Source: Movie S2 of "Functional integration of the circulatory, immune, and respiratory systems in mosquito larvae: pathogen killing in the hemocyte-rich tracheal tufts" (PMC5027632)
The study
The authors inject fluorescent particles, dyes and bacteria into the body cavity of fourth-instar larvae and adults of the malaria mosquito Anopheles gambiae, and ask how immune cells (hemocytes) and hemolymph circulation work together during infection at each life stage.

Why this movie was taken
To follow bacteria inside a living larva immediately after injection. Larvae were injected with E. coli expressing GFP at the side of the mesothorax (in the thorax, outside this view). The movie is fluorescence imaging through the dorsal cuticle of the posterior body; GFP-E. coli appear white on a dark background. No separate hemocyte label is mentioned. Single dorsal view, anterior left; the matching stills mark abdominal segments VI to VIII from left to right. About 4 min of real time, 10 s per 1 s of movie. The file opens with a title card and closes with a plate of six stills (5 to 240 s; scale bar 500 µm); neither is live footage.

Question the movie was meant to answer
Where do the injected bacteria go in the posterior abdomen, and how does their distribution change over time?

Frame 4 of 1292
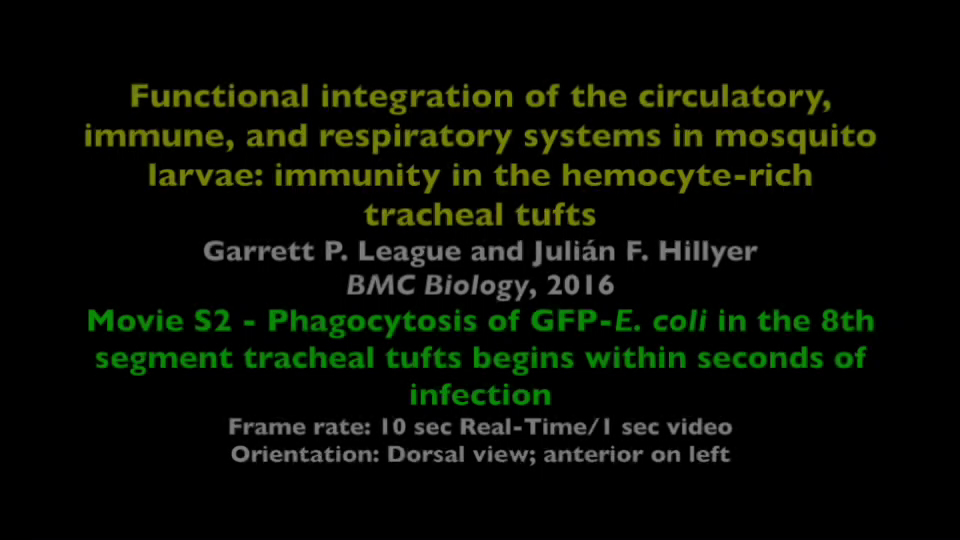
The subject is the open circulation of a fourth-instar *Anopheles gambiae* larva, where hemolymph bathes the organs directly and the dorsal vessel, a muscular tube along the dorsal midline, keeps it moving. Other work on these larvae shows that the heart pumps only toward the head and draws hemolymph in through openings in abdominal segment VIII, so fluid released in the thorax must drift back through the body cavity to the tail before re-entering the heart. Segment VIII is also the respiratory end of the larva: its spiracles feed the two main tracheal trunks, and tufts of fine tracheae sit there in the returning flow. Hemocytes attached to these tufts would be well placed to catch microbes just before hemolymph re-enters the heart.

The experiment tests this by releasing GFP-*E. coli* into the thorax and following them in segments VI to VIII. GFP reports where bacteria are; because hemocytes are unlabelled, a signal that stays put would show retention, while uptake into cells has to be inferred.

No larva is visible yet, so the frame says nothing about the animal's state. The title card gives the authors' conclusion, phagocytosis in the segment VIII tufts within seconds, which the footage must now support.

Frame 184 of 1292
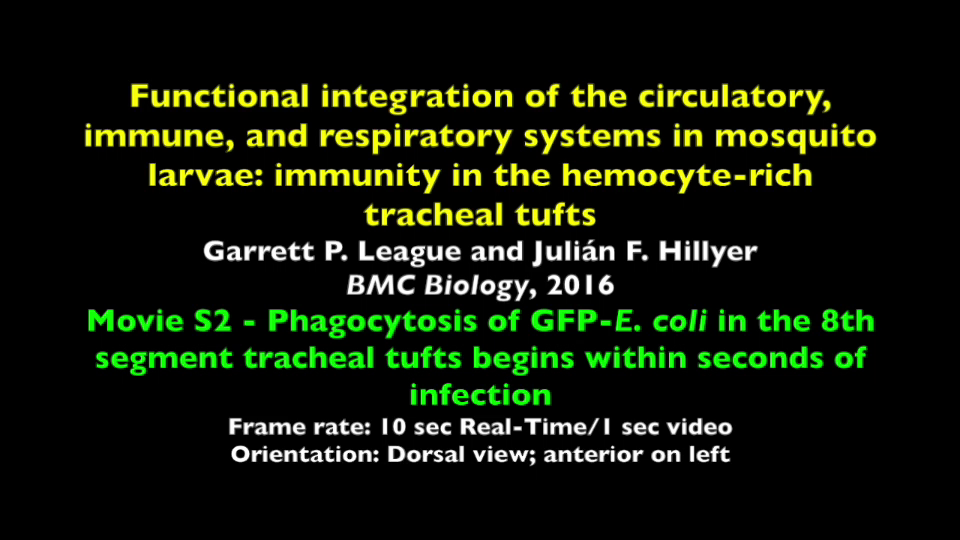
The larva is still not in view, so these frames show nothing about its circulation or immune response; only the title card is present, and this stretch is not time after infection.

The card's tenfold time compression does affect how the biology should be read later. Bacteria carried in hemolymph should shift or vanish between moments, whereas bacteria held by tissue should stay in place and brighten as more arrive. Signal that builds up within seconds would best demonstrate delivery and capture. In other phagocytes, binding to surface receptors can be that quick, but closing the membrane around a bacterium commonly takes tens of seconds to minutes. GFP alone cannot separate bound from engulfed bacteria, so the phagocytosis named on the card will need support from evidence outside this movie.

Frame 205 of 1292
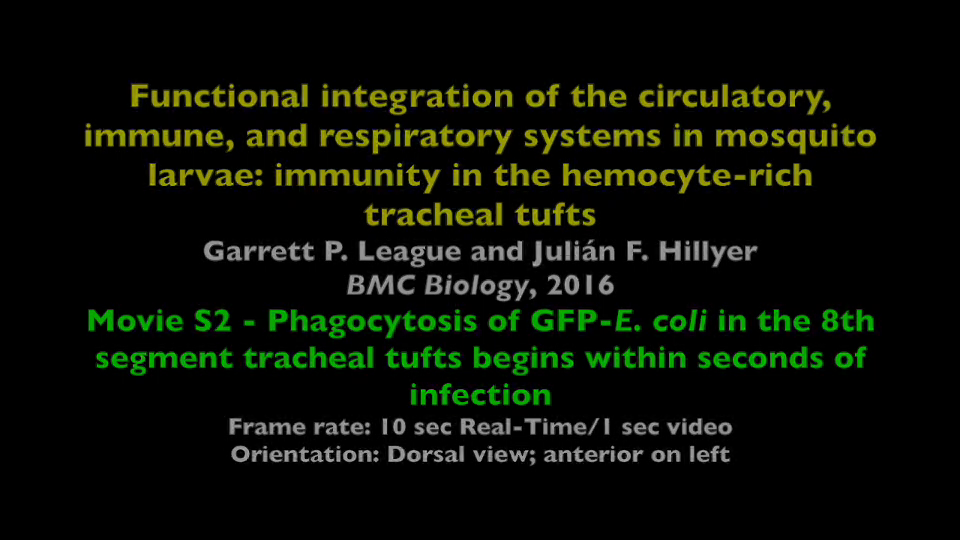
The larva's circulation and immune response still cannot be seen: only the title card is present, and it is dimming as the movie hands over to the live footage. No bacteria have arrived or been lost in this interval. If the footage fades in the same way, a first overall brightening would not mean bacteria are reaching the tail; only signal that rises in some tissues and not others would.

The first live frames also need care because the injection itself probably pushes fluid through the open body cavity. Bacteria found in segments VI to VIII within seconds could have been carried by that pressure as well as by the heart-driven return flow. Delivery alone would therefore say little about immunity. Stronger evidence for capture would be signal that keeps building at fixed sites in segment VIII while the neighbouring hemolymph stays dim or clears.

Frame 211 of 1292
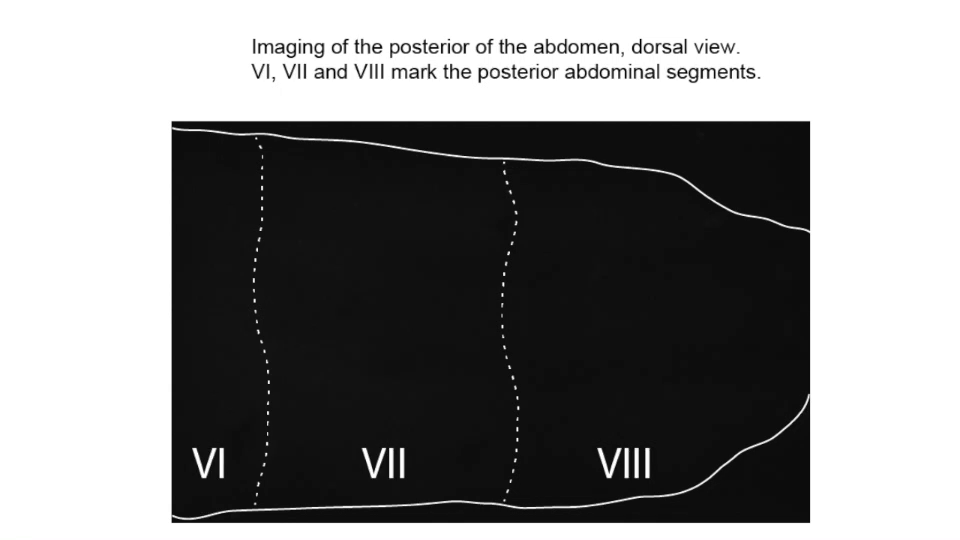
The posterior abdomen is now in view, with no discrete GFP-*E. coli* in segments VI to VIII. Tissue inside the drawn body outline is almost as dark as the space outside: only a faint, even glow lifts it, slightly stronger over VI and VII than over VIII. The bacteria probably have not yet reached the tail, although a few dispersed in hemolymph could be hidden in that glow. The labels suggest an orientation view, so this frame cannot fix the moment of injection.

The near-darkness gives a useful baseline. Gut, fat body and cuticle contribute at most a weak background, from autofluorescence or from light scattered back from the thorax, so bright or grainy signal later can be attributed mainly to bacteria. Bacteria arriving from the thorax should pass through VI and VII before reaching VIII. Signal concentrated in VIII while the segments upstream stay dim would favour local retention over general flooding of the body cavity.

The view is already at full brightness, so the slow fade-in I warned about is now less of a concern.

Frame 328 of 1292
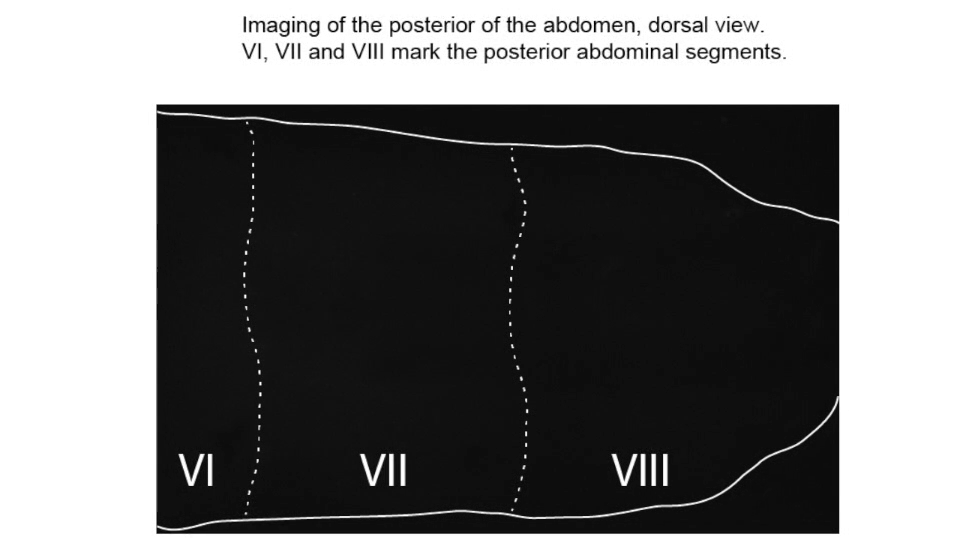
The posterior abdomen shows no biological change: segments VI to VIII keep the same faint glow, with no detectable GFP-*E. coli* in the hemolymph, along the dorsal midline or at the tracheal tufts of segment VIII. The outline enlarges evenly, labels included, which is a zoom on what is probably a held still rather than the larva stretching or swelling.

This matters for timing. The darkness cannot be counted as a delay while bacteria travel back from the thorax, and it says nothing about how fast hemolymph moves. Nor does the lack of motion mean the heart is at rest, because an unlabelled vessel would be invisible here. My earlier baseline should therefore be treated as one reference image, not a period of observation before bacteria arrived; low, uneven background is still a fair reading if later footage uses the same exposure.

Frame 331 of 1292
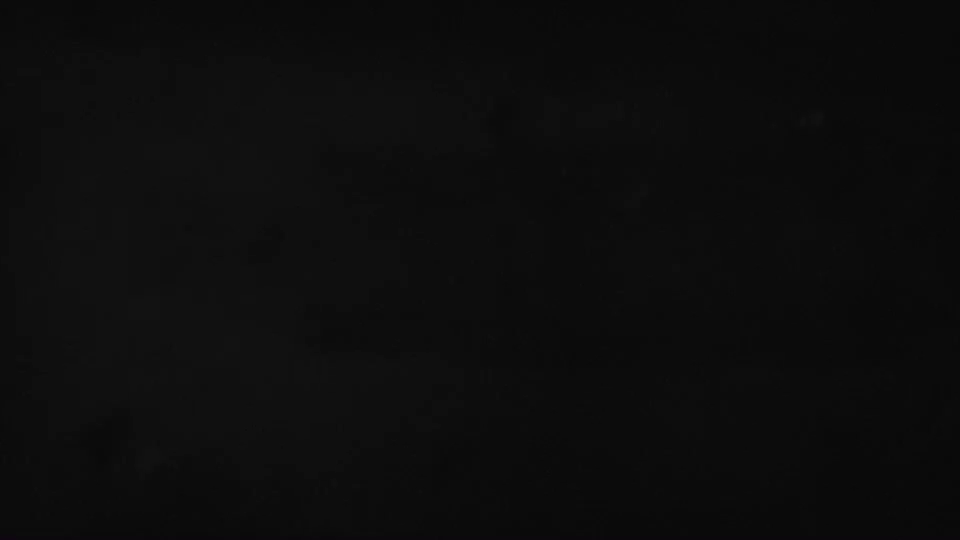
The posterior abdomen still shows no clear build-up of GFP-*E. coli*: the movie has cut to what is probably the start of the live recording, and segment VIII is nearly black as recorded. The same weak haze as in the labelled view covers the body, highest toward the anterior end and fading toward the tail, with a few faint specks farther back.

Two darker lengthwise strips interrupt this haze, one on each side of the midline from VII back into VIII. They probably mark the main tracheal trunks, whose gas-filled tubes would mask light from below. Since the strips are present before any bacteria are obvious, dim gaps there later need not mean that bacteria are absent.

The haze itself could be weak autofluorescence from gut or fat body, light scattered from the injected thorax, or the first dilute bacteria in the hemolymph. One dim, heavily compressed frame cannot separate these. Tissue glow should keep its pattern, whereas arriving bacteria should brighten and move toward the tail. The specks likewise could be early bacteria or fixed cuticular features. Capture in segment VIII would have to appear as discrete signal that rises and stays.

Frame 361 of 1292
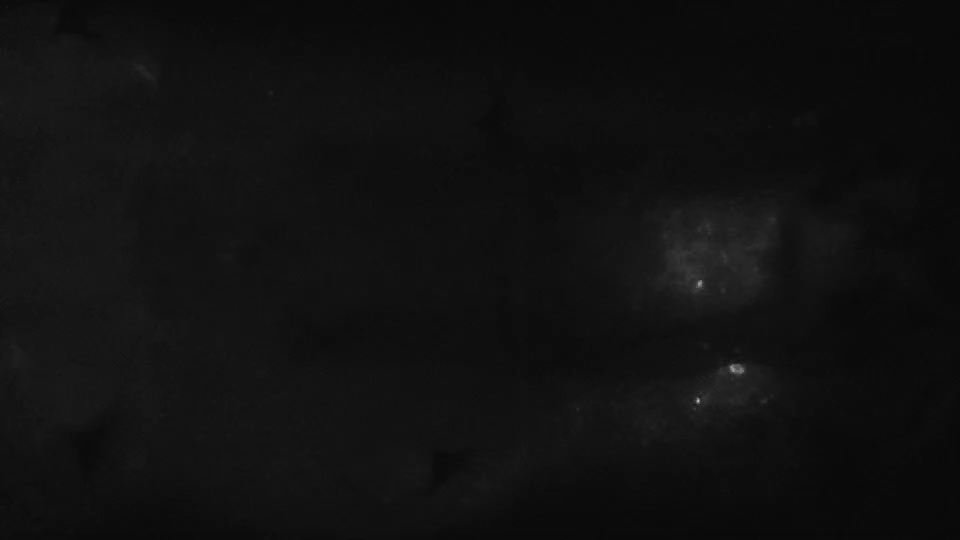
Bacteria are now reaching the tail and concentrating in segment VIII, in what is probably about ten seconds of real time. The segment stays dark for about the first four seconds, then GFP-*E. coli* appear almost together as a faint midline glow and a band along one flank. The midline patch turns sharply granular by the end, while bright clumps form in the flank patch; the opposite flank stays dim.

Hemolymph is evidently still carrying some bacteria: one bright clump in the midline patch is gone moments later, and another appears briefly behind it. Segment VI brightens diffusely in step with VIII, gaining a little under half as much as the midline patch, so arriving bacteria or light scattered from the thorax probably contribute there; VII gains least. The grains and clumps, rather than the glow, are what set VIII apart. That fits capture near the tracheal tufts and heart entry, but hemolymph showing through clearer cuticle between the dark lengthwise strips could look similar. The one-sidedness may reflect the path of the injected fluid. Retention requires these grains to stay put; engulfment is not shown.

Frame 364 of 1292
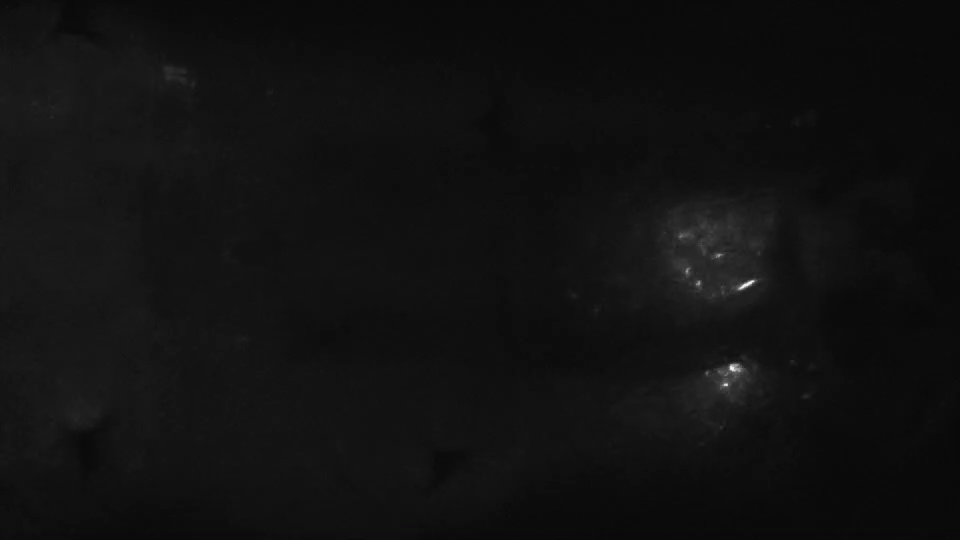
Segment VIII now appears to hold some bacteria while hemolymph carries others past, all within roughly a second of real time. The large GFP-*E. coli* clump at the inner edge of the flank patch keeps its place, as does a smaller clump in the midline patch, an early hint of retention. Around them the population turns over: several new grains appear in the midline patch, and a second flank clump is lost from its former position as another appears closer to the large one.

A bright, straight streak at the rear of the midline patch is probably a bacterial aggregate moving fast enough to smear during one exposure. Its slant gives the path but not the direction, and bacteria lined along a fine trachea could look similar unless the streak persists.

Upstream, VI keeps brightening diffusely, and a faint streaked clump near the border of VI and VII on the opposite flank changes shape and place between moments, so bacteria are probably moving there too; VII stays dimmest. Staying put for a second fits adhesion to tuft hemocytes, but also snagging on tracheae, and does not show engulfment.

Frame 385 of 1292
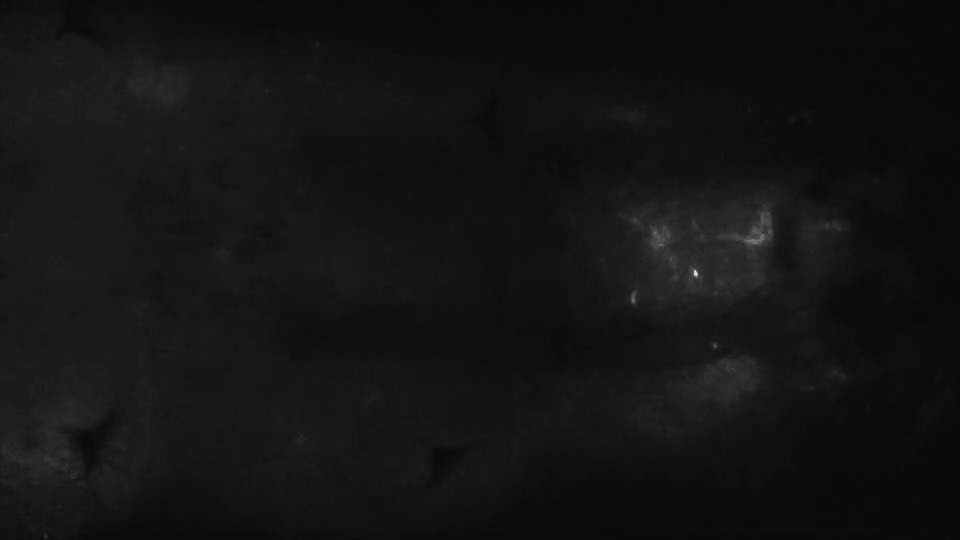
Hemolymph is still moving most of the bacteria through segment VIII, with only a few staying put over roughly seven seconds of real time. The flank patch first fills with GFP-*E. coli*, passing through a swirled, ring-like stage that suggests eddying fluid, then drops within about a second to a dim haze. That is too abrupt for killing or digestion; the bacteria were probably swept away or carried below focus. The large flank clump I took as an early hint of retention was therefore not firmly held.

The straight streak vanished at once, supporting a moving aggregate, and a hooked trace now at the rear of the midline patch may be another path, direction unknown.

Better candidates for capture are three small grains, two in the midline patch and one between the patches, which hold position for several seconds while their surroundings change. They fit adhesion to tuft hemocytes, or snagging on tracheae. Faint cloudy patches near the anterior flanks suggest more bacteria are circulating there.

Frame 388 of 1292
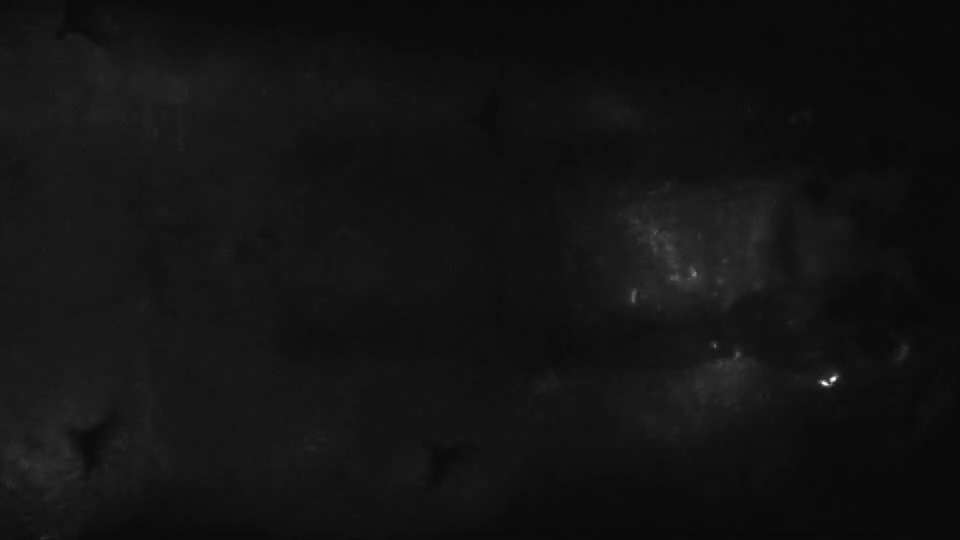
Hemolymph keeps turning over the bacteria in segment VIII while a few stay fixed, over roughly one second of real time. The three small grains I picked as candidates for capture, two in the midline patch and one between the patches, hold position again. The brightest has dimmed without moving, perhaps because part of an aggregate washed off or shifted out of focus; a second is too short for digestion to be a likely cause.

The hooked trace at the rear of the midline patch has gone, so it was more likely GFP-*E. coli* in transit than bacteria lining a trachea. New grains string obliquely across the midline patch, one appears at the inner edge of the flank patch, and a bright pair lights up farther toward the tail. That pair could be newly arrived aggregates or one aggregate caught at two moments; whether it stays will distinguish lodging from passage.

Steady grains in moving fluid strengthen the case for adhesion, though not for engulfment.

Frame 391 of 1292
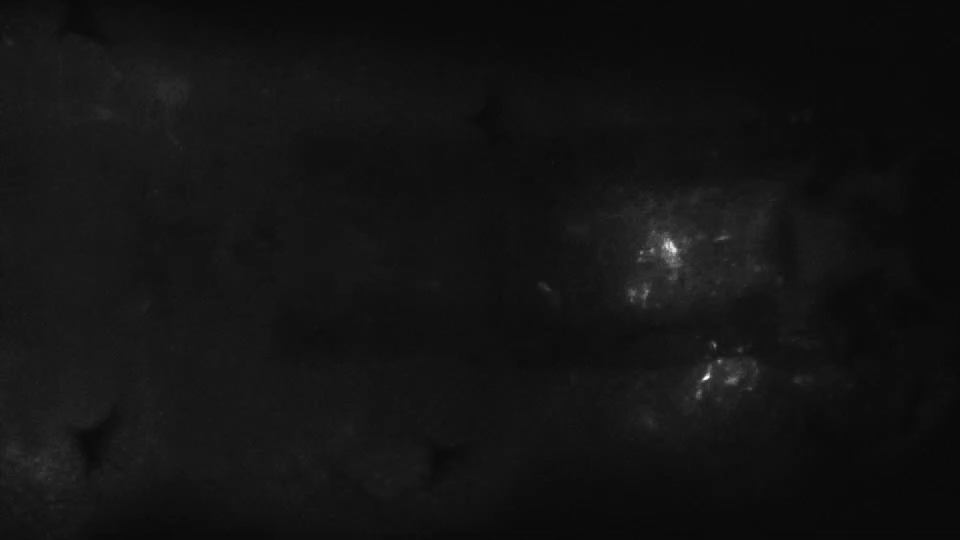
Hemolymph brings another batch of GFP-*E. coli* into segment VIII within roughly a second, while a few bacteria stay where they were. The bright pair farther toward the tail has gone, leaving only a faint smudge nearby, so it was probably in transit rather than lodged. A compact bright clump has formed along the oblique string of grains in the midline patch, too fast for bacterial growth and so likely new arrivals; whether it persists will separate accumulation from passage.

Of the capture candidates, the grain between the patches holds its position, and signal remains at the flank-side edge of the midline patch, now with a second grain beside it. The other midline grain can no longer be followed confidently.

The flank patch again shows a ring-like outline with a bright clump on its edge. Its return weakens my eddy explanation: bacteria may instead be outlining a tissue surface, perhaps a tracheal tuft. Short streaks within and anterior to the midline patch suggest continuing flow, direction unresolved.

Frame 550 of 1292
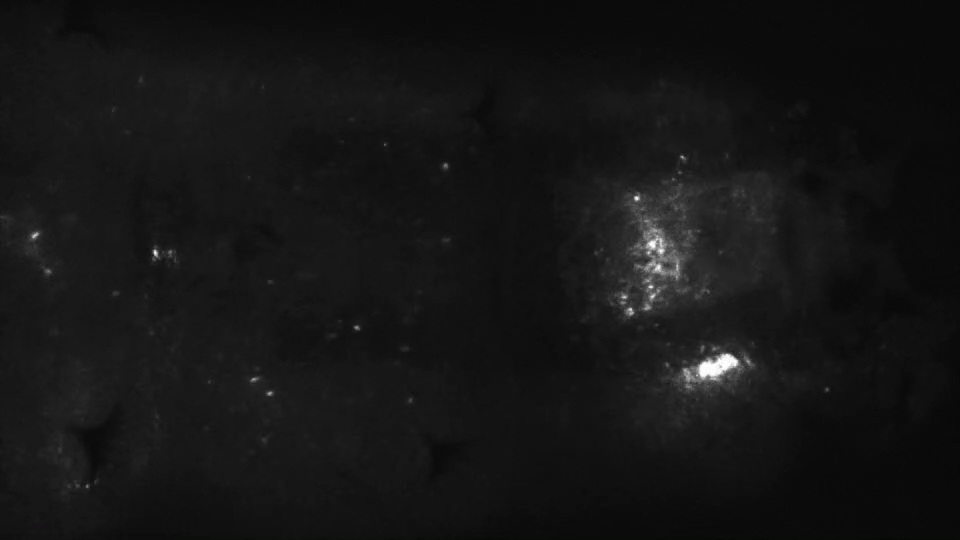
Segment VIII shifts from passing bacteria to retaining them over roughly 50 seconds of real time. The flank patch fails to hold its first load here: its ring-like outline fills into a bright compact clump of GFP-*E. coli* within about six seconds, then most of this is swept off within two or three seconds, leaving a thin rim along the inner edge. That rim then thickens, and by about 20 seconds into the interval it is a compact mass that stays. Its core is saturated, so further accumulation there cannot be judged.

The midline patch changes little at first, then builds into a granular band across the body axis. It too can shed: about 45 seconds in, the rear part of its bright core disappears within two or three seconds, just as large clumps appear in transit behind it, and only part returns. Grains along its edges hold position for tens of seconds.

The diffuse glow over VI stays level while VIII builds, which weakens my pooling explanation and favours capture from passing hemolymph, probably by hemocytes on the tracheal tufts. The sudden losses suggest that early bacterial clumps are only loosely attached. Segments VI and VII also gain scattered grains, some stationary, which may mark isolated hemocytes on other tissues. Engulfment has had time to occur, but GFP cannot show it.

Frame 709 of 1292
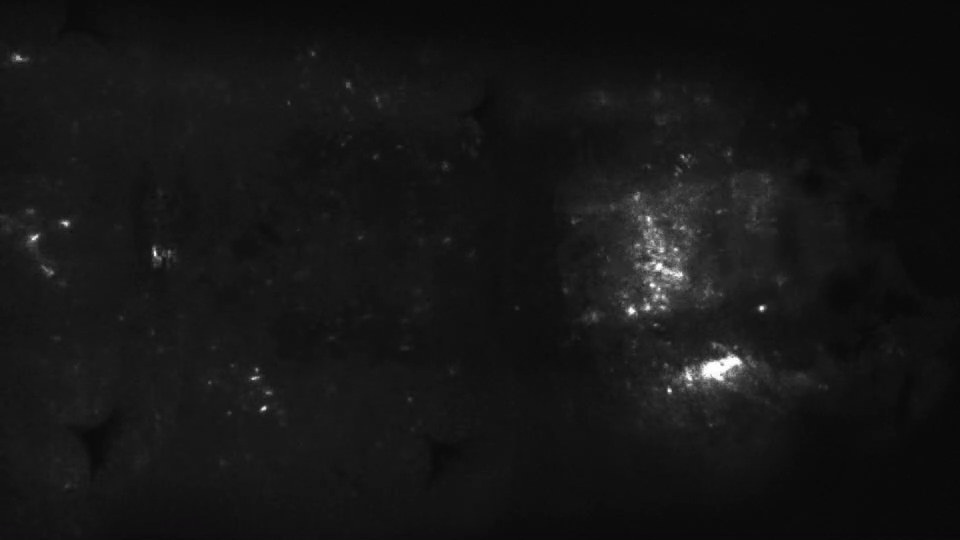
Segment VIII has moved from rapid loading to holding, over roughly 50 seconds of real time. The saturated flank mass keeps its place, and a faint fan of fine strands brightens toward the tail from it within the first 20 seconds and then persists, as expected if bacteria coat a branching surface such as tracheoles. The midline band keeps its granular pattern, with edge grains nearest the flank mass staying put throughout. Retention is not absolute: the band's bright outer grain on the opposite side persists for most of the interval, then fades, while another becomes established just inside it. Some GFP-*E. coli* still travel as brief streaks and grains behind the band.

Slower net gain could mean the nearest binding sites are filling or fewer bacteria are passing; the unchanged diffuse glow over VI gives no sign of depletion, though that glow may not report hemolymph alone. Adhesion to tuft hemocytes remains the best fit, and internalization could now be under way unseen.

Segments VI and VII gain a few lasting grains, including one beside an existing midline cluster, others joining a flank pair, and several toward the opposite flank that hold for ten seconds or more. One long-held grain in rear VII is largely lost near the end, after more than a minute, so sparse sites can also let go.

